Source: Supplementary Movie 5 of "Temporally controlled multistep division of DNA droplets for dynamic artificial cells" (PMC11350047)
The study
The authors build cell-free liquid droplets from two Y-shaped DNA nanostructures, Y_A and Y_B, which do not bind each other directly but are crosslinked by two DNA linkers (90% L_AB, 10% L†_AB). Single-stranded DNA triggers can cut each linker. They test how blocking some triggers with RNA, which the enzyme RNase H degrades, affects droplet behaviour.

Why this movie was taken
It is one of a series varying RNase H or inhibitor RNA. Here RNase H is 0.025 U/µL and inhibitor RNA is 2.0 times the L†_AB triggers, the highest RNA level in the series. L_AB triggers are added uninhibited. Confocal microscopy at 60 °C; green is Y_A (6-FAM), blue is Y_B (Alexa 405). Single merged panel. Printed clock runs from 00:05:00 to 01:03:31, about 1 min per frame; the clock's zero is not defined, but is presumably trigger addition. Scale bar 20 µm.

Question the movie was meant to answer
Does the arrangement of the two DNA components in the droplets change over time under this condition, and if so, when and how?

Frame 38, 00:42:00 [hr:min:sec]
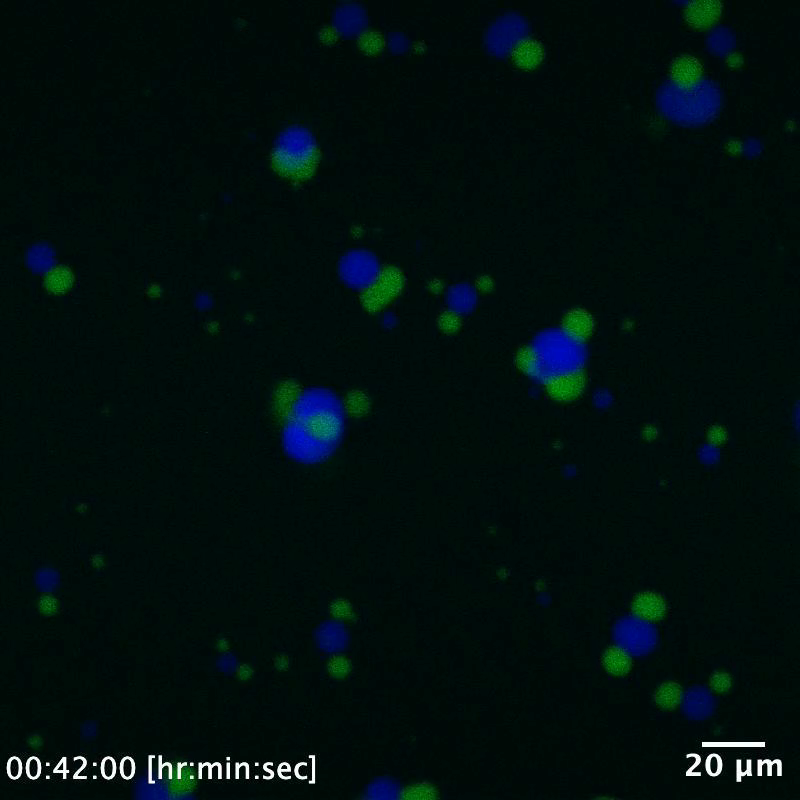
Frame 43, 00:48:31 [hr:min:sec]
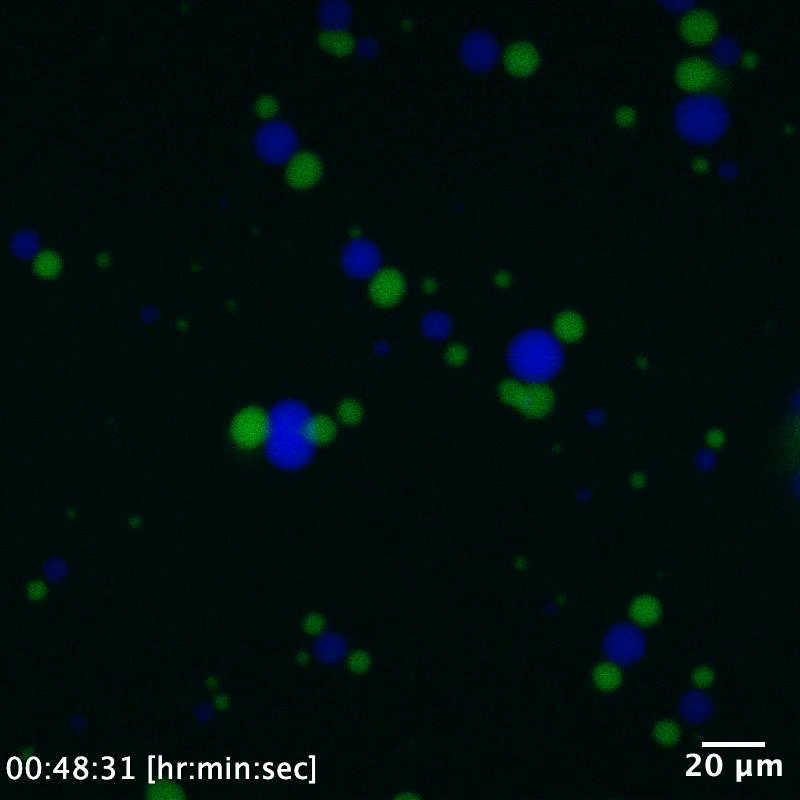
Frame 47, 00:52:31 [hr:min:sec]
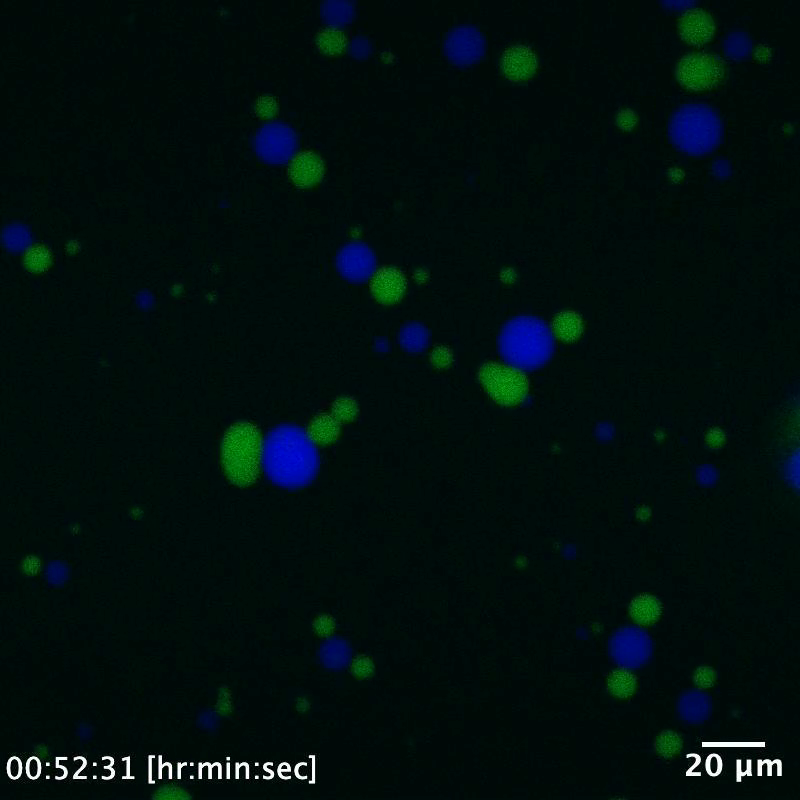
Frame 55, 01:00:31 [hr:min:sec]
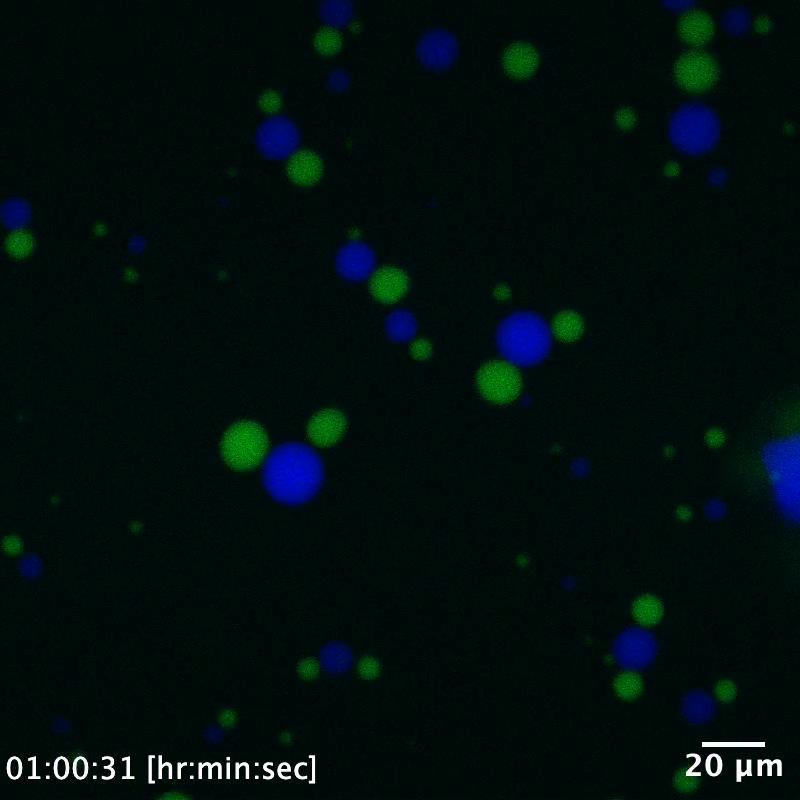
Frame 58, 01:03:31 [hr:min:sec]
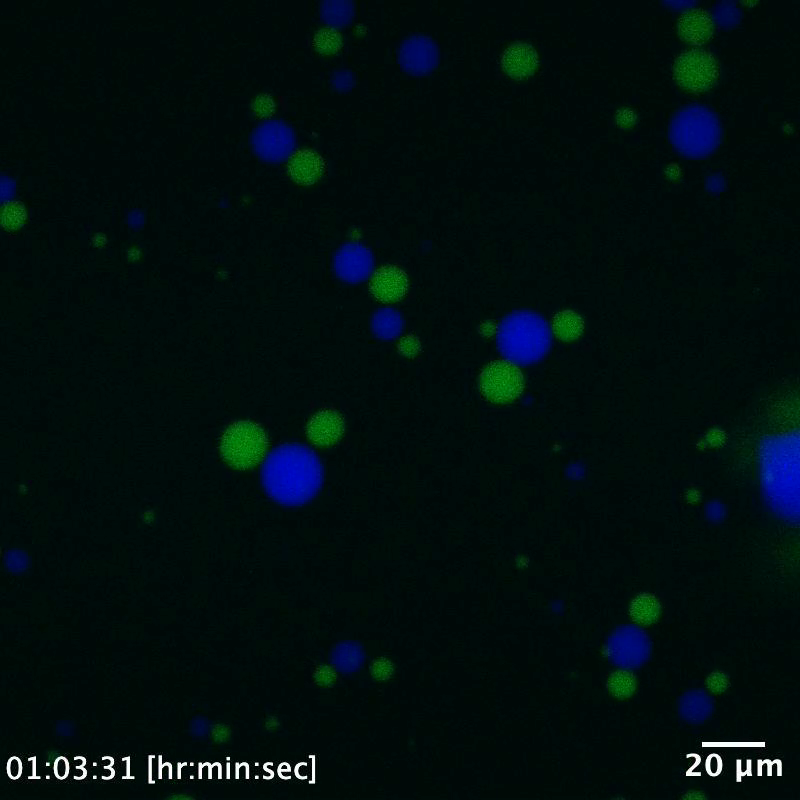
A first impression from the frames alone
Many bodies are nearly immobile in absolute position, so constant Y_A–Y_B spacing need not mean surviving bridges. Seen: from about 48 to 63 min the upper-left triplet hardly moves relative to the field. A freed Y_A bead only a few micrometres wide also stays in place, and in the top pair Y_A stays almost still while similar-sized Y_B drifts away steadily. Other small beads wander by many micrometres. Established: a free bead this small in hot buffer should diffuse visibly over 15 min. Inference: some bodies are probably pinned to the glass, which would keep neighbours at constant spacing without any L†_AB. This weakens part of the earlier inference of residual attraction; only pairs that move or turn together really test adhesion.

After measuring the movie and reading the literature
Stuck droplets cannot show whether division left bridges
After these DNA droplets split, about 20 of 53 tracked pieces barely moved, probably because they stuck to the chamber, so the steady spacing of stuck neighbours proves nothing, although in two sister movies freely moving pairs still stayed together.

What was not tested comes first: no flow, no z-stack, no linker-free droplets. The cause of sticking and the nature of any bond are therefore inferred.

The observation stands. In frames 43-58, 20 of 53 tracked bodies take median one-minute steps below 0.5 um, about a twentieth of free diffusion. The freed Y_A bead moved 1.4-3.0 um per minute until frame 43 and then nearly stopped. In the top pair, Y_A moved 0.7 um net and Y_B 19.4 um. One correction: in the named triplet the upper Y_A does move, mainly round its Y_B partner. Stage jitter is 0.07 um.

Attachment to the BSA-coated glass is the best explanation for the still bodies. Published work shows that BSA coatings often fail to stop condensates sticking. Still bodies appear in all four other movies opened, from 9 of 58 in S3 to 40 of 57 in S4, and mobility already differed before division. Preferential sticking of Y_A, striking in the main movie, does not repeat.

The warning about spacing is justified, and wider than I first wrote. The number of contacts with two still members depends on the cut: 1, 5 or 7 of 11 in the main movie, and 13 to 21 of 24 in S1. Two touching spheres also part slowly because fluid must enter the gap. In a simulation, unbonded pairs at 2% of bulk mobility remain together in 61-98% of runs. Constant spacing among slow pairs is therefore uninformative, and my earlier null overstated the case.

The warning does not dispose of attraction everywhere. In S2 and S3, contacts with a moving member persisted in 27 of 27 and 16 of 17 cases; with both bodies at 1.0 um per minute or more, in 13 of 13 and 9 of 10. Unbonded pairs at 14-40% of bulk mobility would do so in 0-3% of runs. Triplets travel intact. In the main movie the evidence is thin: two contacts with both bodies at or above 0.8 um per minute, both kept, including one that turned 110 degrees with gap 1.3 to 1.4 um. Against it, 4 of 13 moving contacts parted, although this movie has the most inhibitor RNA. Apparent new contacts did not survive inspection.

The source paper plots pixel overlap and, in what I read, does not discuss spacing or sticking. The finding is mainly a sound caution about ordinary surface sticking. Flow, better passivation and linker-free controls would settle the rest.

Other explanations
- Registration or stage effect: <5%.
- Slow only from wall drag or viscosity: about 10%. Would slow equal-sized bodies alike; a 1.2 um bead is among the stillest while others of its class step about 3 um.
- Pinning plus lubrication, no cohesion: about 35% for main, about 20% for S2/S3, and cannot be excluded at all for most S1/S4 pairs. Against it in S2/S3: pairs and triplets travel tens of um intact.
- Tangential motion as proof of bonding: weak. Radial/tangential ratio is 0.09-0.14 for contacts chosen only on early frames at the 0.5 um cut, against 0.70-1.10 for near neighbours in four movies; but in S4 near neighbours give 0.31 (n=5), and main contacts rise to 0.26 at the 1.0 um cut (4 pairs). Lubrication also lowers it.
- Y_A sticks more than Y_B: main 9/10 v 1/10 for r>4.5 um, but S2 4/8 v 4/15, S3 2/8 v 4/11, S4 0/2 v 8/8, S1 3/3 v 7/9. Not general.
- Bond type where present: residual L-dagger_AB, non-specific adhesion or other; untested.

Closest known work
- PMC11145189 (opened by passages), nearest: BSA and mPEG/BSA coatings often fail to stop condensates sticking; on Pluronic they move and rotate freely, anchored ones are arrested with little wetting. Same: surface attachment halts condensates. Differs: protein condensates; not used to judge whether divided droplets are still bonded.
- PMC10415743 (opened by passages): linkers give Janus and multi-compartment DNA droplets; cites Jeon, Nguyen and Saleh 2020 on sequence-controlled adhesion of two DNA liquids (not opened, title only).
- PMC11350047: same movies, different measure.
Left as new: the mobility audit of these movies, and contact retention of moving pairs in S2 and S3 after colour separation.

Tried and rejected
- Fresh contacts between separate bodies: withdrawn. Automated counts were main 0/4, S4 0/1, S2 4/11, S3 3/8, S1 2/3 staying; by eye one S3 event was a pair already touching, i.e. a track error, and one S2 event was a Y_A body next to Y_B with a visible gap.
- My earlier random-direction null (2.3 of 13 expected in main) ignored lubrication and is replaced by a check.
- My earlier radial/tangential test chose pairs by persistence, which is circular; redone on early frames only.
- First tracker clipped edge objects; fixed. One script failed on syntax.
- Contacts lost in longer windows: main 4/25, S3 4/32, S2 1/45, S4 0/21, S1 0/30, automated.

